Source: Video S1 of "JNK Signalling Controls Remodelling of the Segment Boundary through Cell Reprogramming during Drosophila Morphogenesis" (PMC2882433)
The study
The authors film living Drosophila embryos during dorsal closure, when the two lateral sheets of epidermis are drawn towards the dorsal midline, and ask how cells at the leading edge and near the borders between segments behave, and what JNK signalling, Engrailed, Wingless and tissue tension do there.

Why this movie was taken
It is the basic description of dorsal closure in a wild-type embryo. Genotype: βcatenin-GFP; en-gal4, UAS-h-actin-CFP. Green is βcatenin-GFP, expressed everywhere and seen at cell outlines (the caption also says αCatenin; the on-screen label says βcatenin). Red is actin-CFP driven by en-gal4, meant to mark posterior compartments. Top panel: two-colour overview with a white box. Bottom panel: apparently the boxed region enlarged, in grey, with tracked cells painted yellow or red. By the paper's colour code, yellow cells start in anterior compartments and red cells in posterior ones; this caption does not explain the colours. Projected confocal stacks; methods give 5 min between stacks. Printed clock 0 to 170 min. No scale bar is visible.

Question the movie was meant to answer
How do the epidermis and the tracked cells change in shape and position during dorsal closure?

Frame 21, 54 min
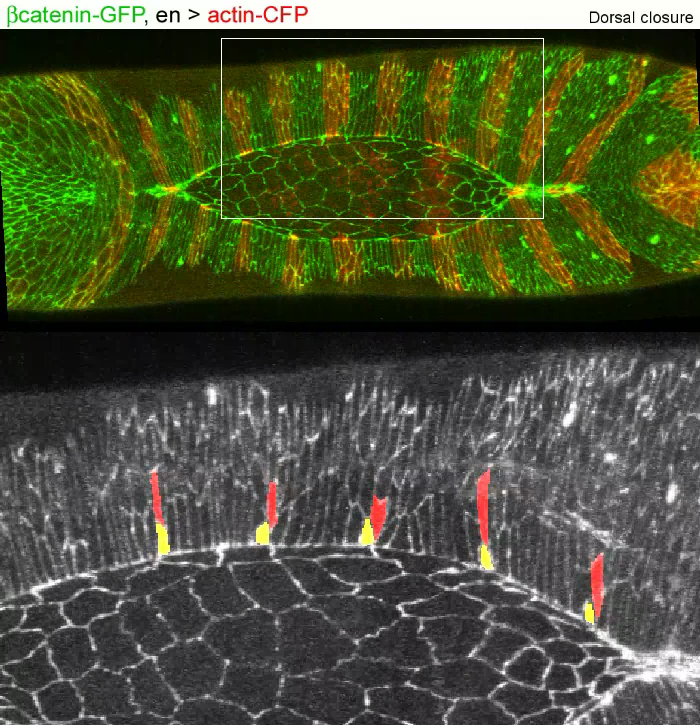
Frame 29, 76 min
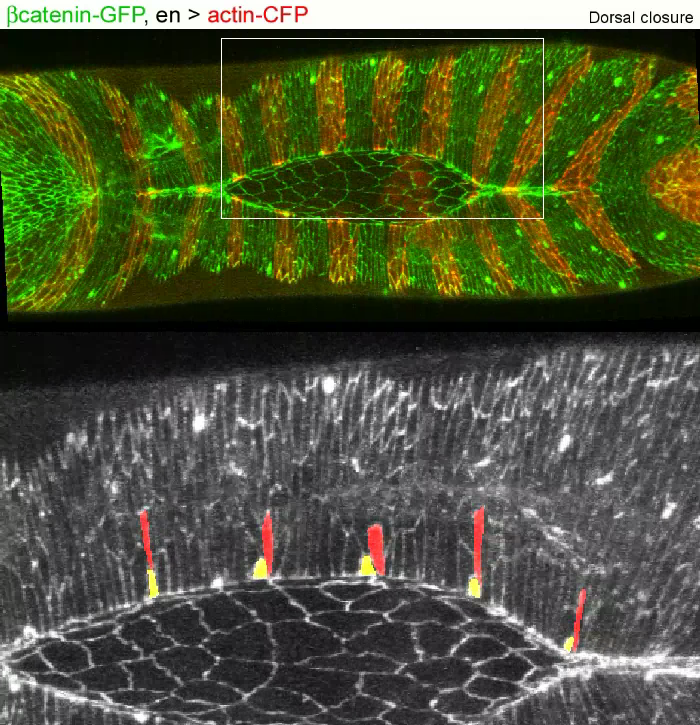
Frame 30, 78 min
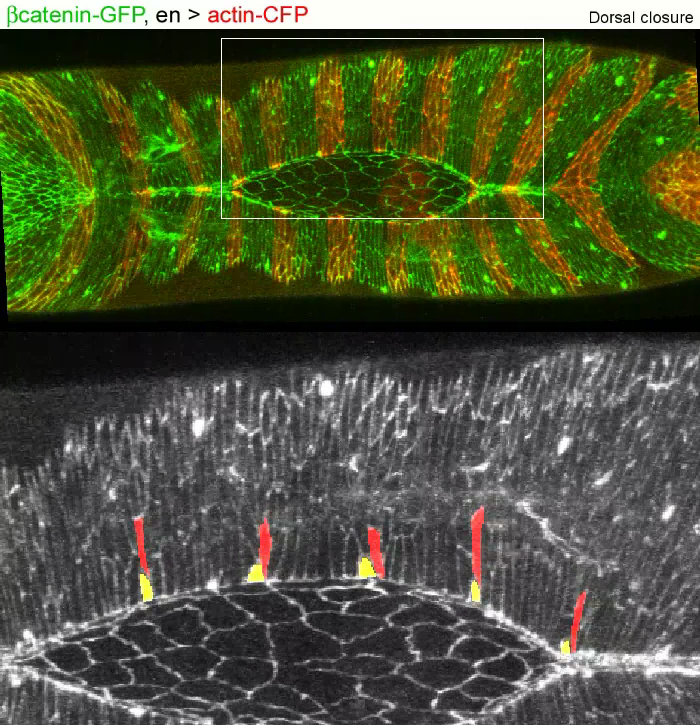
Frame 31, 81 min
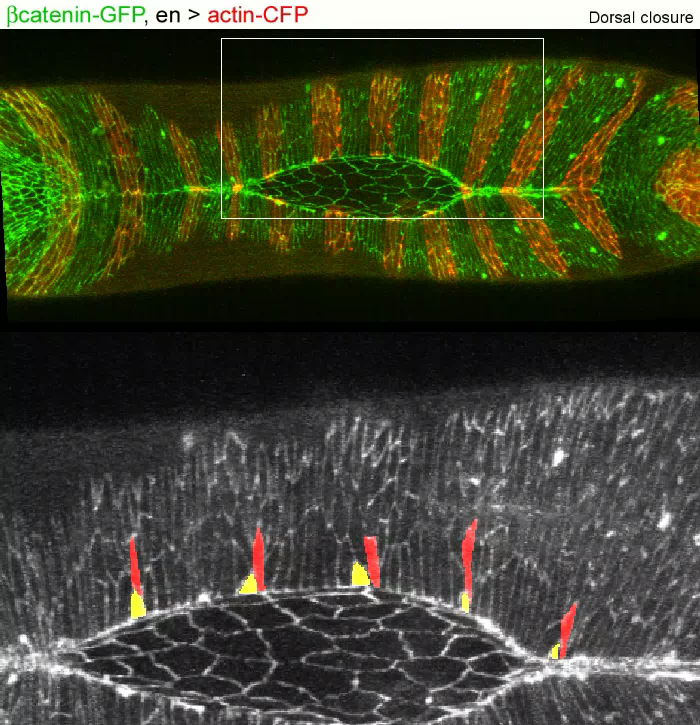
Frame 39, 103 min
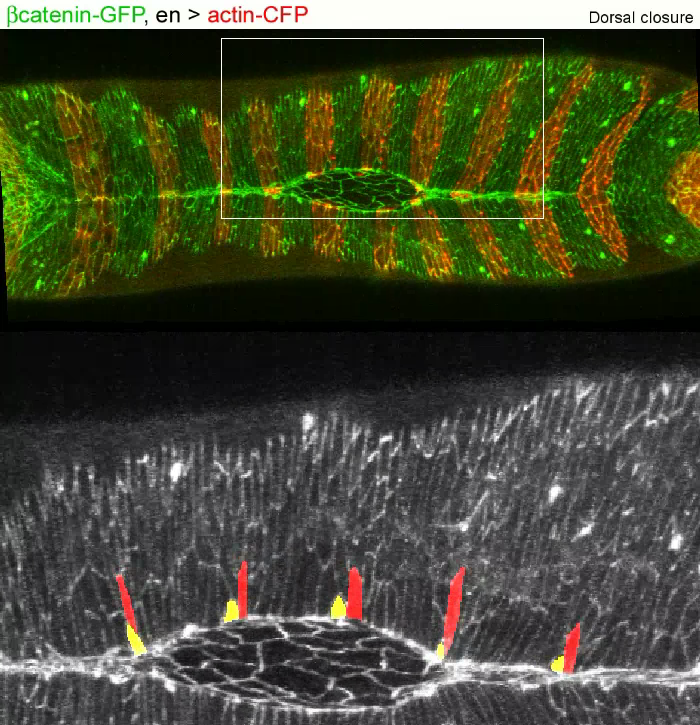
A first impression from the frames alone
A posterior-compartment cell from the second row moves into the front row on the tail side of the tracked anterior cell in every pair. Seen: every red cell starts behind its yellow partner. Each later slides forward beside it and ends level with it at or near the margin or seam, always on the tail side. The approximate order is fifth, middle and second, fourth, first. The rearrangement survives sealing. Established: compartment borders normally restrict mixing, and the front row is usually treated as one fixed row. Inference: this is a polarised intercalation, repeated at each segment border, that locally breaks row order and sets an anterior cell into posterior territory. It may be patterned by segment identity and helped by edge tension or JNK signalling, none of which is tested here. Later work on 'mixer cells' describes a related event, so the same-side bias and the staggered order are the parts most worth a second look.

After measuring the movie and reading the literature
Second-row cells join the front at segment borders
While the fly embryo's back closes, at each of five followed segment borders a painted second-row cell pushes up to the front row, ending on the tail side of a marked neighbour, which is the event the source paper discovered and named.

What cannot be tested here comes first: there is no depth data, only five borders on one flank of one embryo are painted, and the movie contains no perturbation.

As the dorsal hole closes, the front row of epidermal cells is often treated as a fixed line. The reader noticed that a red-painted second-row cell climbs into that line beside its yellow partner. In 5 of 5 pairs this is so. Red tips start 16-46 px behind yellow and end between 8 px behind and 9 px ahead, displaced 10-21 px tailward. Measured against the bright margin instead, red starts 18-49 px away and ends at the seam in all five.

Several measurements go against the reader's details. The middle pair is at or ahead of the fifth, then the second, and much later the fourth and first: about 51-59, 63, 71-81, 118 and 122 printed minutes, on a clock that is not linear in frames. Pair 1's red cell was not tailward until it inserted. Pair 4's red tip stays about 8 px short of yellow's. Pairs 1 and 4 reach the midline as or after it seals locally, so they join a seam rather than a free edge.

Paint alone could mislead. Bare outlines could be checked at one of the five pairs and in Video S2; both show a front cell narrowing while a cell behind wedges in along its tail side. Where JNK is blocked in anterior cells, the corresponding cells stay behind. Raising JNK gives eight insertions at one border. With Wingless in anterior cells none is seen, though second-row cells are unpainted there.

The interpretation, a side-biased intercalation that leaves an anterior cell in posterior territory, is supported, and is the paper's central finding. The text places intercalating cells posterior to each 'mixer' cell, with timing regulated along the edge. Figure 1 paints the cells, draws the tail-side entry, and plots timing and counts for every border. The remaining figures test Engrailed, JNK, Wingless and tension; supplementary figures add schemes and stains. The cause is thus the paper's result, not something this movie shows. A 2019 study also describes both cell types, added at different times in different stripes.

What is left is one late border in one embryo, within the fluctuation the paper describes; Table S1 could not be opened to compare. I score this as already in the source paper.

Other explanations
1. Overlap in projection without real contact: about 4%. For: projected stacks, painted cells, bright seam at pairs 1 and 4; unpainted outlines checked at only 1 of 5 pairs here. Against: bare outlines in Video S2, and red lies at the seam in 5 of 5 at the end.
2. Skew or stretching without insertion: about 1%. For: pairs lean as zipping passes, and yellow's tip withdraws or extends by a few px late. Against: red-to-seam distance itself falls to zero in 5 of 5, while Video S4 closes and elongates without it.
3. Selection of favourable pairs by the painters: cannot be excluded from this movie. Against: the paper's counts in 11 embryos give about one PI cell per border from A1-2 to A5-6.
4. Stagger set only by the zipper's arrival: not supported as the sole cause, since pair 3, among the last sealed, inserts first. It may still matter for pairs 1 and 4, which arrive near or after local sealing.

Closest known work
PMC2882433 (source, opened): the same event, row, side, borders and timing, with tests. Nothing new is left except one late border in one embryo.
PMC6469929 (eLife 2019, opened): nearest other paper; reports mixer cells and posterior intercalating cells moving up from a more ventral row, added at different times in different stripes, and suggests they equalise compartment width. It credits the PI cells to Millard and Martin 2008 and homeotic control of mixing to Gettings 2010 and Roumengous 2017 (neither of the 2008 and 2017 papers opened). Differs in asking how the two flanks match.
PMC5344535 (PLoS Genet 2017, matching passages only): cites the mixer cell result.
PMC3989595 (eLife 2014, search summary only): boundary crossing in regenerating wing discs; different tissue and trigger.

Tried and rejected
A simple head-to-tail or zipper-driven order: rejected (order 3, 5, 2, 4, 1). 'Always on the tail side': rejected for pair 1 before insertion. Linear frame timing: rejected against the printed clock. Repeated frames: none. Automatic margin detection: failed in several frames where it caught another bright line. Scoring contact on the unpainted lower flank of the main movie: too coarse. Literature searches: checks.

